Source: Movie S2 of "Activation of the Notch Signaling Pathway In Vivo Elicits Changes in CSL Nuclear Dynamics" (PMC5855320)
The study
The authors use live imaging, photobleaching recovery and single-molecule tracking in Drosophila larval salivary glands to study how Su(H), the fly CSL, behaves in nuclei with Notch signalling off or on.

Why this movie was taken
It is part of the single-molecule tracking of Su(H) in cultured, live salivary glands, described in the section on Notch-OFF nuclei. Su(H) is fused to mEOS3.2, which converts irreversibly from green to red emission under 405 nm light. Only a small proportion is converted, so single red molecules, excited at 561 nm, can be followed. The image is greyscale fluorescence; coloured lines are the computed track drawn over it (the meaning of individual colours is not stated). Two panels side by side each follow one molecule, with its diffusion coefficient printed: left D = 0.001 µm²/s, right D = 0.7 µm²/s. The printed clock runs from 0 to 690 ms over 70 frames, about 10 ms per frame. No scale bar is given.

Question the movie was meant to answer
How do individual Su(H) molecules move in the nucleus of a living cell?

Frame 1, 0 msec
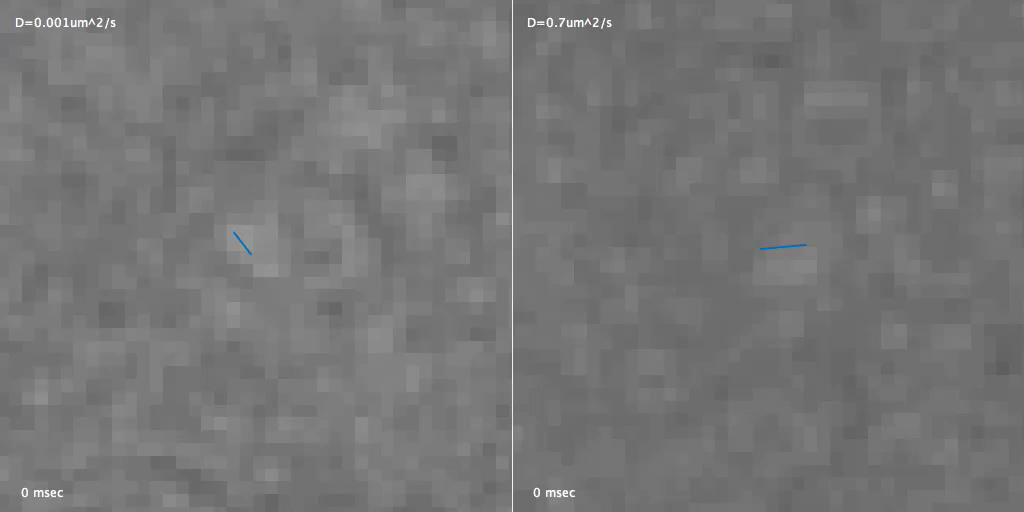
Each panel follows one Su(H) molecule inside a living salivary gland nucleus, where polytene chromosomes carry many aligned copies of the DNA Su(H) can bind. Su(H) is the DNA-binding partner of the Notch pathway. Without signalling it can recruit the co-repressor Hairless, and when Notch is cleaved, its intracellular domain joins Su(H) and Mastermind to activate target genes. To find those sites, Su(H) must move through the nucleoplasm and sample chromatin, and the experiment asks how it divides its time between moving and being held. Because only a few mEOS3.2 tags have been photoconverted, most Su(H) in these nuclei is invisible here.

At 0 ms both molecules are faint, barely above the background, and each track is a single short segment, so neither has yet revealed how it moves. The printed coefficients predict typical 10 ms displacements of about 6 nm for the slow molecule and 170 nm for the fast one. The slow molecule's first segment, about half as long as the other's, is therefore probably mostly localisation error. If the slow molecule is chromatin-bound, as its coefficient suggests, its track should stay compact while the fast molecule's spreads through the nucleoplasm.

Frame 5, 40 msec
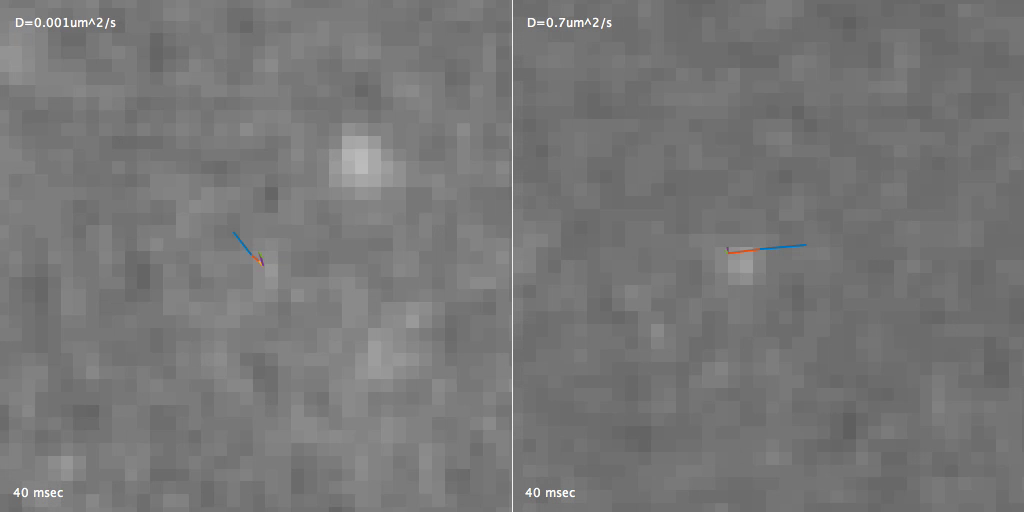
The slow Su(H) molecule is behaving as if held. After its longer opening step, it takes only short ones that fold back on themselves, keeping the track compact. This fits binding to chromatin, although four more positions cannot exclude slow movement in a confined space. Its spot is clearest at 20–30 ms and nearly gone at 40 ms, probably because few photons are collected in 10 ms, or because of mEOS blinking or a small shift in focus; fading alone does not show release.

The fast molecule makes two long steps in the same direction, then barely moves from about 20 to 40 ms. One coefficient may therefore hide a change of behaviour: a brief encounter with chromatin could slow a freely moving molecule. A chance run of short steps remains possible.

An untracked spot near the slow molecule, visible from 10 ms, stays roughly in place while its brightness varies. It is probably another photoconverted Su(H), also moving little.

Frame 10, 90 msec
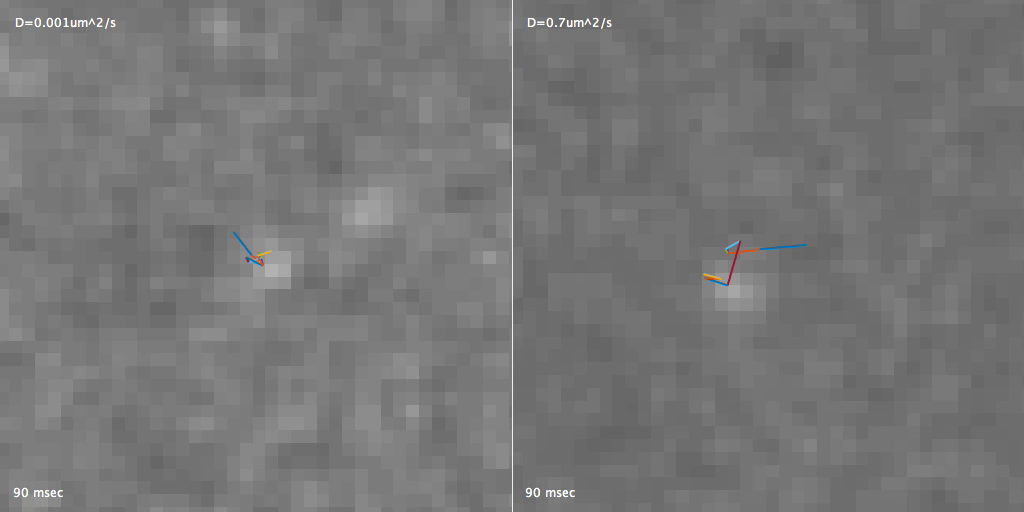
The slow Su(H) molecule is still held. Five more short, reversing steps barely enlarge its track, and after fading at 60–70 ms its spot brightens again in the same place by 80–90 ms. This supports blinking or low photon yield over release, and continued attachment to chromatin is the likeliest explanation.

The fast molecule leaves its pause with one long step, then moves back and forth over a shorter range near its new position. The drawn track runs one position ahead of the spot, so the jump itself falls between 60 and 70 ms and the pause lasts until about 60 ms. Moves and brief slowdowns would fit a molecule sampling chromatin between excursions, but random diffusion at this coefficient also produces uneven steps.

The untracked neighbour vanishes around 60 ms, and a spot reappears nearer the slow molecule. My "moving little" reading therefore holds only to about 50 ms: either it moved or this is another Su(H).

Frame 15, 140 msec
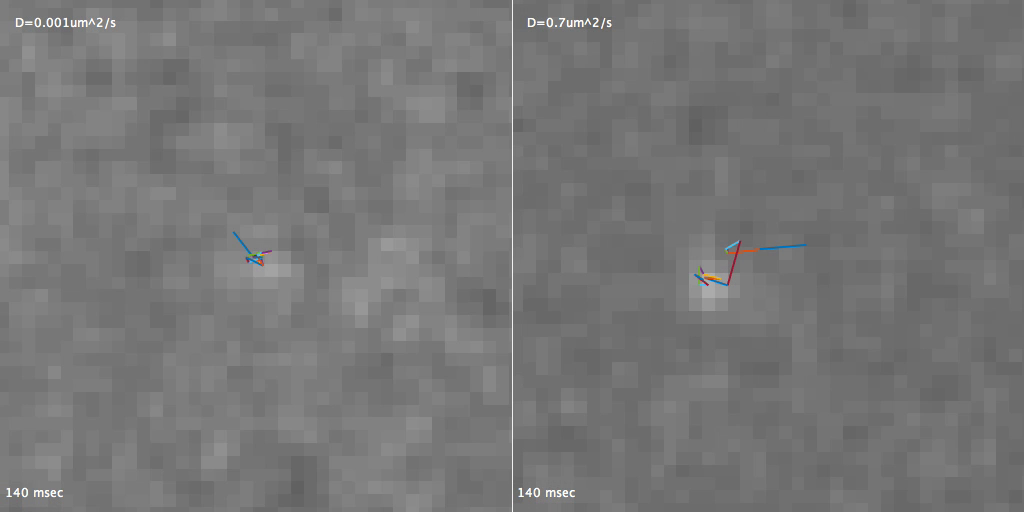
The fast Su(H) molecule has slowed a second time. From about 100 to 140 ms it shuffles back and forth within an area smaller than its first step, where free diffusion at 0.7 µm²/s would typically carry it about 0.33 µm in 40 ms. Transient, probably non-specific contact with chromatin or trapping in a small pocket between chromatin fibres would explain this, but five close positions in a row are not rare in a random walk with this coefficient, so chance is still open. While it lingers, its scatter is about the same as the slow molecule's, so nothing shows it to be held less firmly. Its spot dims at 110–120 ms, looks stretched at 120–130 ms and is compact again at 140 ms, as low photon yield or a little movement within the exposure would produce.

The slow molecule remains held. Its new steps fall almost entirely within the existing track, and its spot flickers but persists, extending apparent binding to about 140 ms, already longer than the fast molecule's pauses.

The untracked neighbour is faint at 100 ms and then lost; the weak patches at 140 ms cannot be assigned to it.

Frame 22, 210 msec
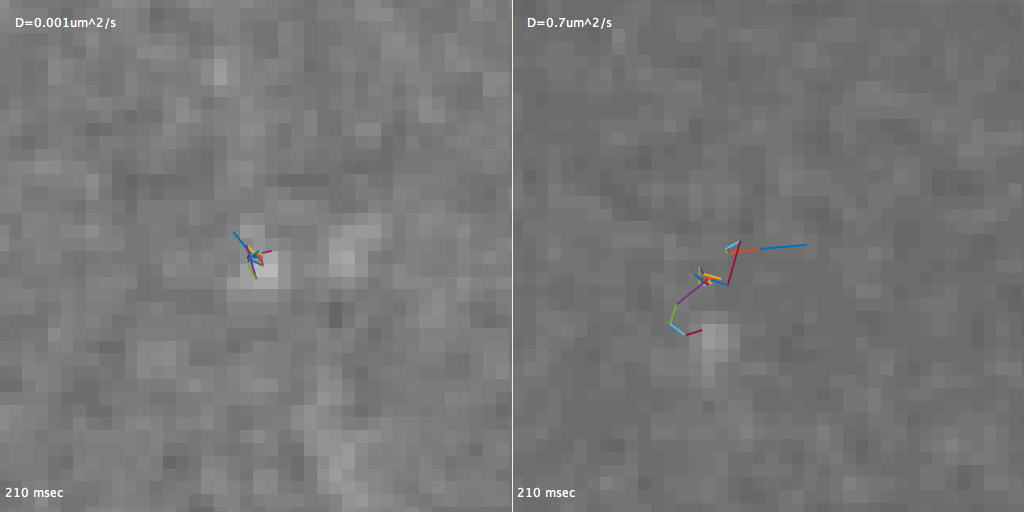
The fast Su(H) molecule has left its second slow phase. It stays at the pause site through about 170 ms, then by 180 ms takes a long step away, followed by moderate steps that curve into a new area. The slow phase therefore lasted roughly 70 ms. A lull this long is uncommon in free diffusion at the printed coefficient, which favours a brief hold, probably weak chromatin contact, then release back into the nucleoplasm, though escape from a small pocket would look similar. Its spot is clear at 210 ms but the new segment is too short to make out, so it may be slowing again or its track may be ending.

The slow molecule makes one excursion, its spot shifting at 180 ms and returning by 190 ms. It brightens near its old site, so stable binding to about 210 ms remains likeliest. The excursion could be localisation error or chromatin jiggle; brief release and rebinding cannot be excluded.

A spot beside it, clearest at 200 ms, shifts between frames, so it is probably another, less firmly held Su(H).

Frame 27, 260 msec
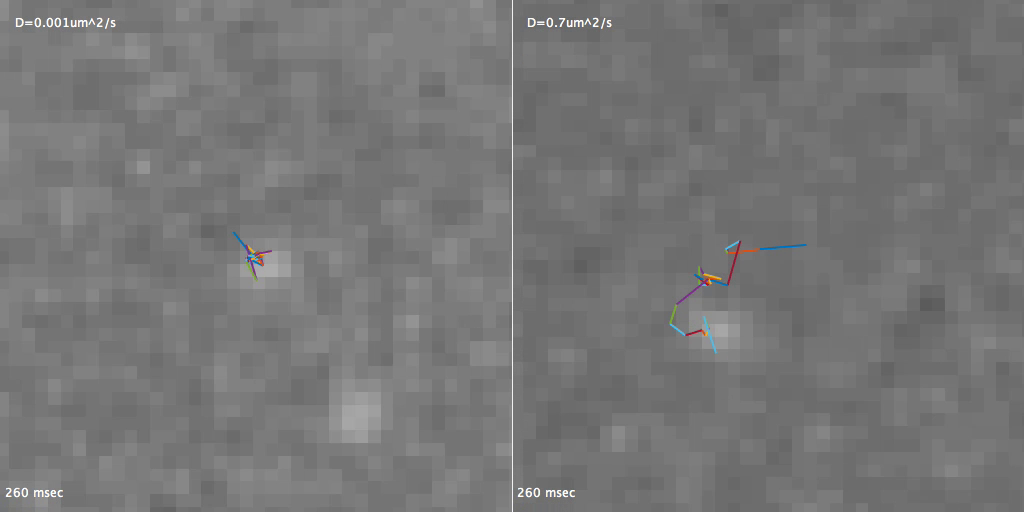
The fast Su(H) molecule has slowed for a third time, so its track was not ending at 210 ms. Its spot stays compact and nearly stationary through 260 ms, while the new steps are tiny until one long segment appears at 260 ms. Because the track leads the spot by one position, that jump probably comes at about 270 ms, making this hold roughly 50 ms. Alone, a pause this short could be chance in a random walk. Three slow phases separated by longer moves would also fit repeated, brief chromatin contacts, probably non-specific sampling, although small nucleoplasmic pockets could trap the molecule similarly.

The slow molecule still adds only short steps inside its existing track. Its spot is somewhat weaker than at 210 ms but is detected in its place in every frame to 260 ms, extending apparent chromatin binding.

The spot beside it fades by 230 ms. Farther away, another molecule, probably photoconverted Su(H), shifts progressively from 230 to 260 ms, apparently more mobile than the held molecule but taking shorter steps than the fast one's jumps.

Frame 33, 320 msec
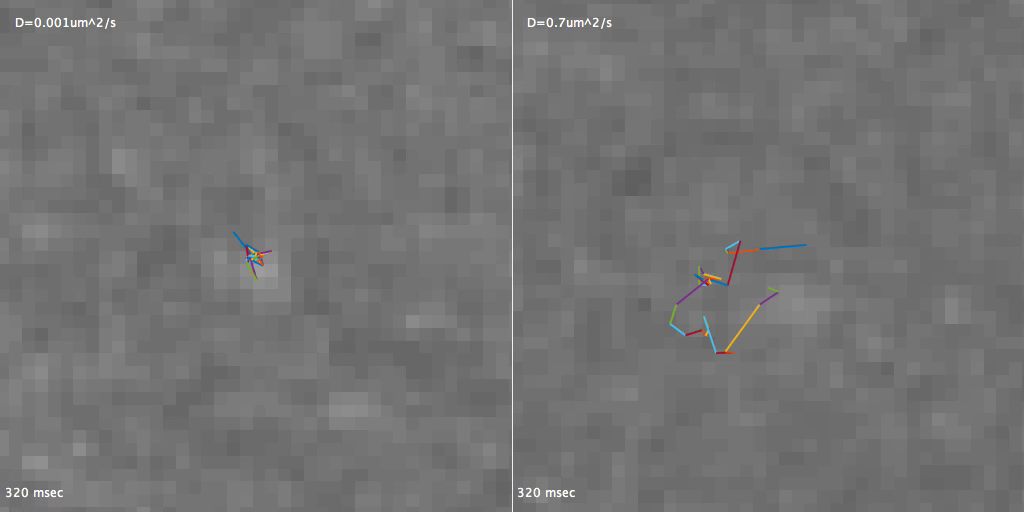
The fast Su(H) molecule is again alternating between short shuffles and jumps. Its spot moves between 260 and 270 ms, as predicted, ending the third slow phase. It then stays close to its new site until about 300 ms before making its longest step so far, followed by a shorter one by 320 ms. This roughly 30 ms slowdown is too brief to separate weak chromatin contact from chance during diffusion. The long step turns back toward the region it started in, so the molecule is wandering rather than travelling in one direction, as expected for a search by diffusion.

The slow molecule nearly disappears at 270 ms, then is bright again at the same place by 290 ms and still present at 320 ms. Chromatin binding to at least 320 ms remains likeliest.

The more distant molecule's "progressive" shift did not continue: it moves back and forth locally until 310 ms, then is lost. It may be Su(H) moving within a restricted region of the nucleus.

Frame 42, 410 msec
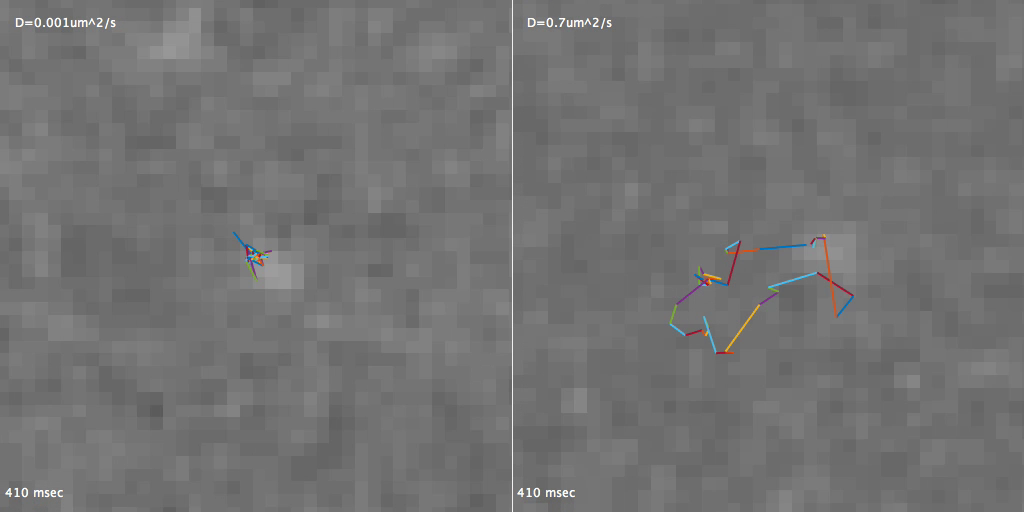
The fast Su(H) molecule has finished a run of excursions and slowed again. It takes moderate-to-long steps in changing directions until about 350 ms. The track then draws its longest jump, from 360 to 370 ms, but no clear spot lies at its 360 ms position; a faint spot is already near the landing site. If this is one molecule, it probably crossed about 0.55 µm between 350 and 360 ms, far more than 0.7 µm²/s would typically allow in 10 ms, so either it can move faster when free or the track has passed to a second Su(H). From 370 to 410 ms the spot stays in one small area, which fits another weak chromatin contact or temporary trapping but could still be chance. In projection the site lies close to where the track began; depth is unknown, so it need not be the same DNA.

The slow molecule dims at 350 ms and is bright again at the same site by 360 ms, extending probable chromatin binding to 410 ms.

Farther away, a spot seen at 360 and again at 410 ms may be another photoconverted Su(H).

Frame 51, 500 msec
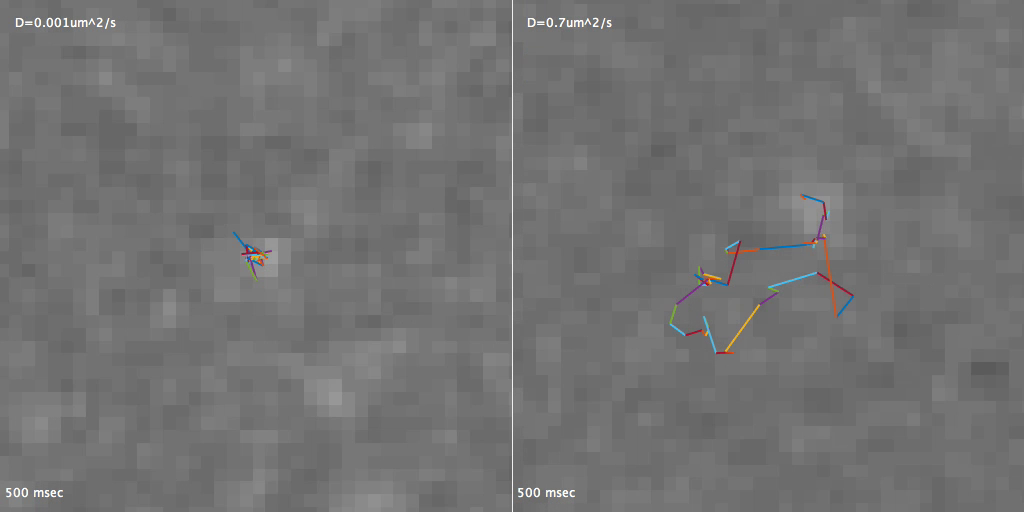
The fast-track Su(H) molecule has left its fourth slow phase. Its spot stays in one small area until about 450 ms and moves away by 460 ms, so this hold lasted roughly 80 ms, slightly longer than the second. Another pause on this timescale adds support for repeated weak contacts with chromatin, though transient trapping would look similar. It then lingers close by from 460 to 490 ms and steps on to a new spot by 500 ms. Since 370 ms none of its steps has matched the long jumps seen earlier, so it may have entered a region where it moves less freely, or be a different molecule from the one followed before 360 ms.

The slow molecule disappears at 450 ms and is back at its site at 460 ms, which favours blinking over departure. Its new steps still cross the existing track, extending probable chromatin binding to about 500 ms.

Farther away, another probable Su(H) appears brightly at 470 ms, perhaps entering focus or emerging from a dark state, then stretches at 480 ms. The fainter spot nearby at 500 ms may be the same molecule, moving more than the held one.

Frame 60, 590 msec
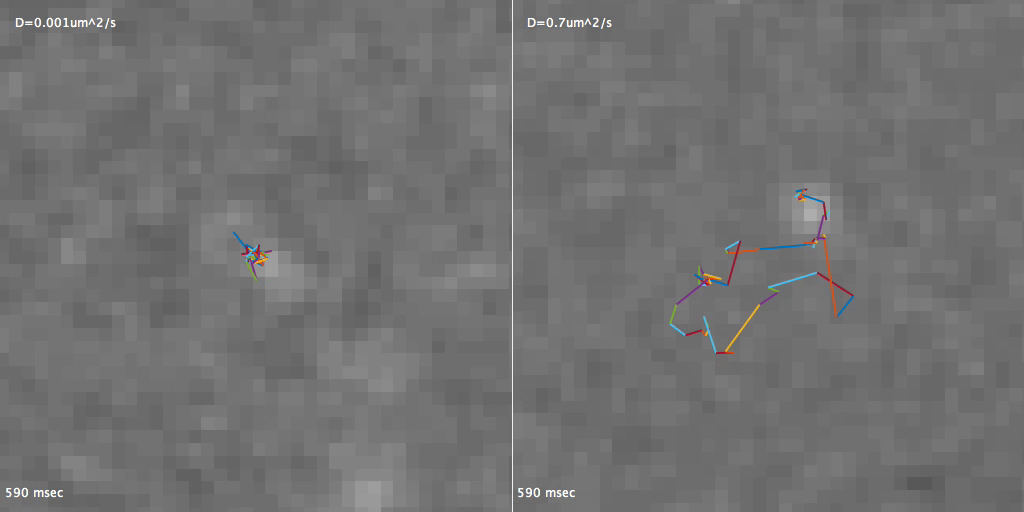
The fast-track Su(H) molecule has entered its longest slow phase yet. From about 500 through 590 ms its spot stays in one place while the track adds only tiny, reversing steps. Free diffusion at 0.7 µm²/s would typically carry it about 0.5 µm in 90 ms, and a pause this long is very rare in a random walk at that coefficient, so chance is now a poor explanation. It is probably held by chromatin, perhaps non-specifically, although trapping in a small pocket is still possible. While this lasts it scatters no more than the slow molecule, suggesting that one Su(H) can switch between mobile and held states.

The slow molecule nearly disappears at 540 ms but is back at its site by 560 ms and remains there at 590 ms, extending probable binding.

The distant probable Su(H) shifts by roughly 0.3 µm between 500 and 540 ms, and a bright spot lies farther along by 570 ms. If this is the same molecule it is still travelling rather than confined, but it fades between sightings, so a second Su(H) is possible; the diffuse patches after 570 ms cannot be assigned to it.

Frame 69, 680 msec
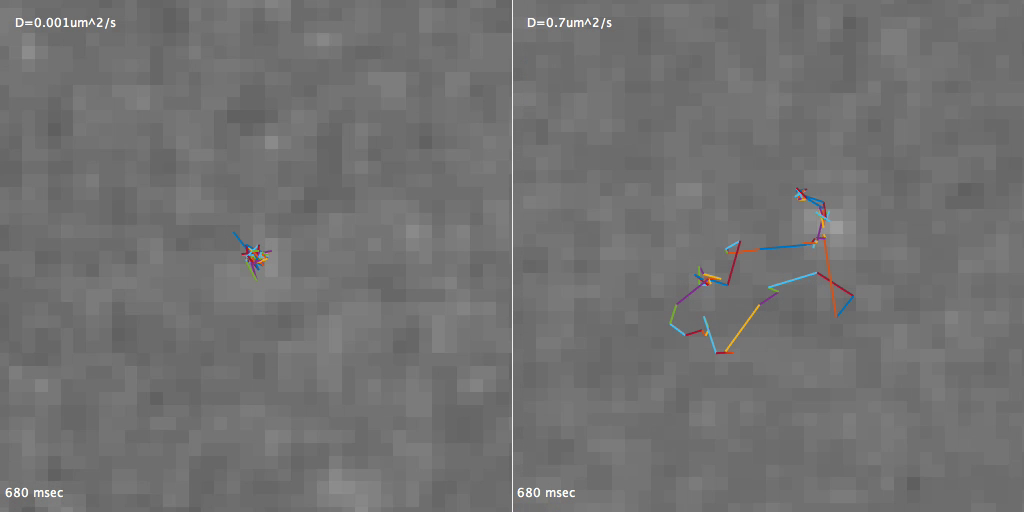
The fast-track Su(H) molecule has escaped its longest slow phase. Its spot stays put through about 630 ms and has shifted by 640 ms, so the hold lasted roughly 130 ms, when free diffusion at 0.7 µm²/s would typically have carried it about 0.6 µm. This strengthens the case for a reversible hold, probably on chromatin, though a small pocket remains possible. It leaves by modest steps back along the path it arrived by, fades at 650 ms, and by 680 ms is lingering where it paused at 460–490 ms. Its motion since 370 ms has been slower and more local than before 350 ms. The single coefficient therefore probably averages unlike periods, unless two molecules were joined at about 360 ms.

The slow molecule stays at its site, dimming by 680 ms, and its new steps do not enlarge the track. Its probable binding has now lasted about 680 ms, only a lower limit, since no release has been seen.

A distant spot recurs at nearly the same place between 590 and 680 ms, possibly another Su(H) that is held and blinking.

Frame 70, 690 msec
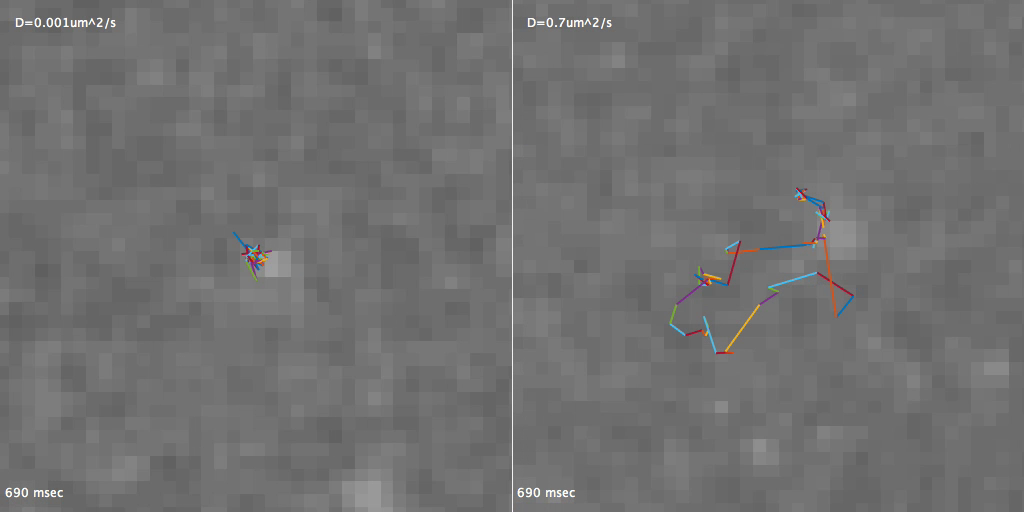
Both tracked Su(H) spots are still visible as the recording ends, so neither track closes with a seen release or bleaching. The slow molecule has brightened again at its site after dimming at 680 ms, which supports low photon yield or blinking over departure. Its probable chromatin binding therefore lasts at least 690 ms. Its positions scatter no more widely over long intervals than over short ones, so its spread is mostly localisation error and chromatin's own jiggle.

The fast-track molecule adds one short step and has now kept to one small area since 640 ms. That is short enough to be chance, so it is at most a possible further hold.

Together, the tracks show one persistently held molecule and one that wanders with repeated slowdowns, as expected if Su(H) searches by diffusion and contacts chromatin for varying times. Two molecules cannot give the fraction in each state, and motion alone cannot distinguish specific Su(H) sites from other chromatin, or reveal whether Hairless is attached. For RBPJ, the mammalian Su(H), even unspecific binding lasts about 0.9 s on average (PMC11787368), so 690 ms does not settle which kind this is.

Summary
Su(H) finds its DNA sites by diffusing through the nucleus and testing chromatin, then can recruit Hairless or, after Notch cleavage, join the activating complex. Sparse photoconversion lets this movie follow individual Su(H) molecules in live salivary gland nuclei.

The slow molecule (0.001 µm²/s) stayed at one site from 0 to 690 ms. It dimmed or vanished repeatedly, as at 60, 270, 450 and 540 ms, but reappeared there each time, and its scatter did not grow with time, so it was probably chromatin-bound throughout.

The fast track (0.7 µm²/s) wanders in changing directions, slowing at about 20–60, 100–170, 210–260, 370–450 and 500–630 ms. Jumps or runs of moderate steps separate these phases. The shorter ones can arise by chance in free diffusion at that coefficient; the longest, about 130 ms, can hardly do so. Brief chromatin contacts would explain the longer slowdowns, as would trapping in small pockets. The long jumps all come before about 370 ms; afterwards motion is several times slower and more local. At 360 ms no clear spot lies where the track places the molecule, so two molecules may have been joined there. Neither track ended in a seen bleach, and the slow molecule was never seen to let go.

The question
Individual Su(H) molecules move in at least two ways: one stays almost fixed, while another wanders and repeatedly slows. The movie answers partly. It clearly shows the contrast: by 140 ms one track is compact and the other spread out, and by 320 ms the difference is unmistakable. The hold at 500–630 ms, as tight as the slow molecule's, followed by movement, suggests that one molecule can switch states, and this does not depend on identity at 360 ms. Two chosen tracks cannot give the proportion in each state or typical residence times, and 690 ms is only a minimum for the slow one. Chromatin is unlabelled, so binding is inferred from motion. Specific sites cannot be distinguished: RBPJ, the mammalian Su(H), stays about 0.9 s even at unspecific sites and minutes at specific ones (PMC11787368).

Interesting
1. The fast track alternates between holds and movement. One coefficient probably averages two or more states, since its longest jumps are too long and its longest hold too long for 0.7 µm²/s. In human cells, the model searcher TetR alternates three-dimensional diffusion with transient non-specific contacts (PMC4507003). Confidence is moderate. Test with state-switching analysis of many tracks and a DNA-binding mutant: fewer holds would implicate DNA, unchanged holds trapping or other partners.

2. Its behaviour changes at about 360–370 ms. Before, it jumps widely; afterwards it makes short moves among neighbouring sites, near its starting point at 370–450 ms and returning at 640–690 ms to where it paused at 460–490 ms. It may have entered a denser, stickier chromatin region, or the track may have passed to a second Su(H). Confidence is low. Test with sparser conversion, faster three-dimensional tracking and labelled chromatin.

3. The fast track lasts 690 ms. Free three-dimensional diffusion would typically move a molecule nearly 1 µm in depth, so holds or confinement may keep it in focus, although choosing a long track, or joining two molecules, would favour this. Confidence is low. Test by comparing the full distribution of track lengths with a freely diffusing nuclear mEOS3.2 control.

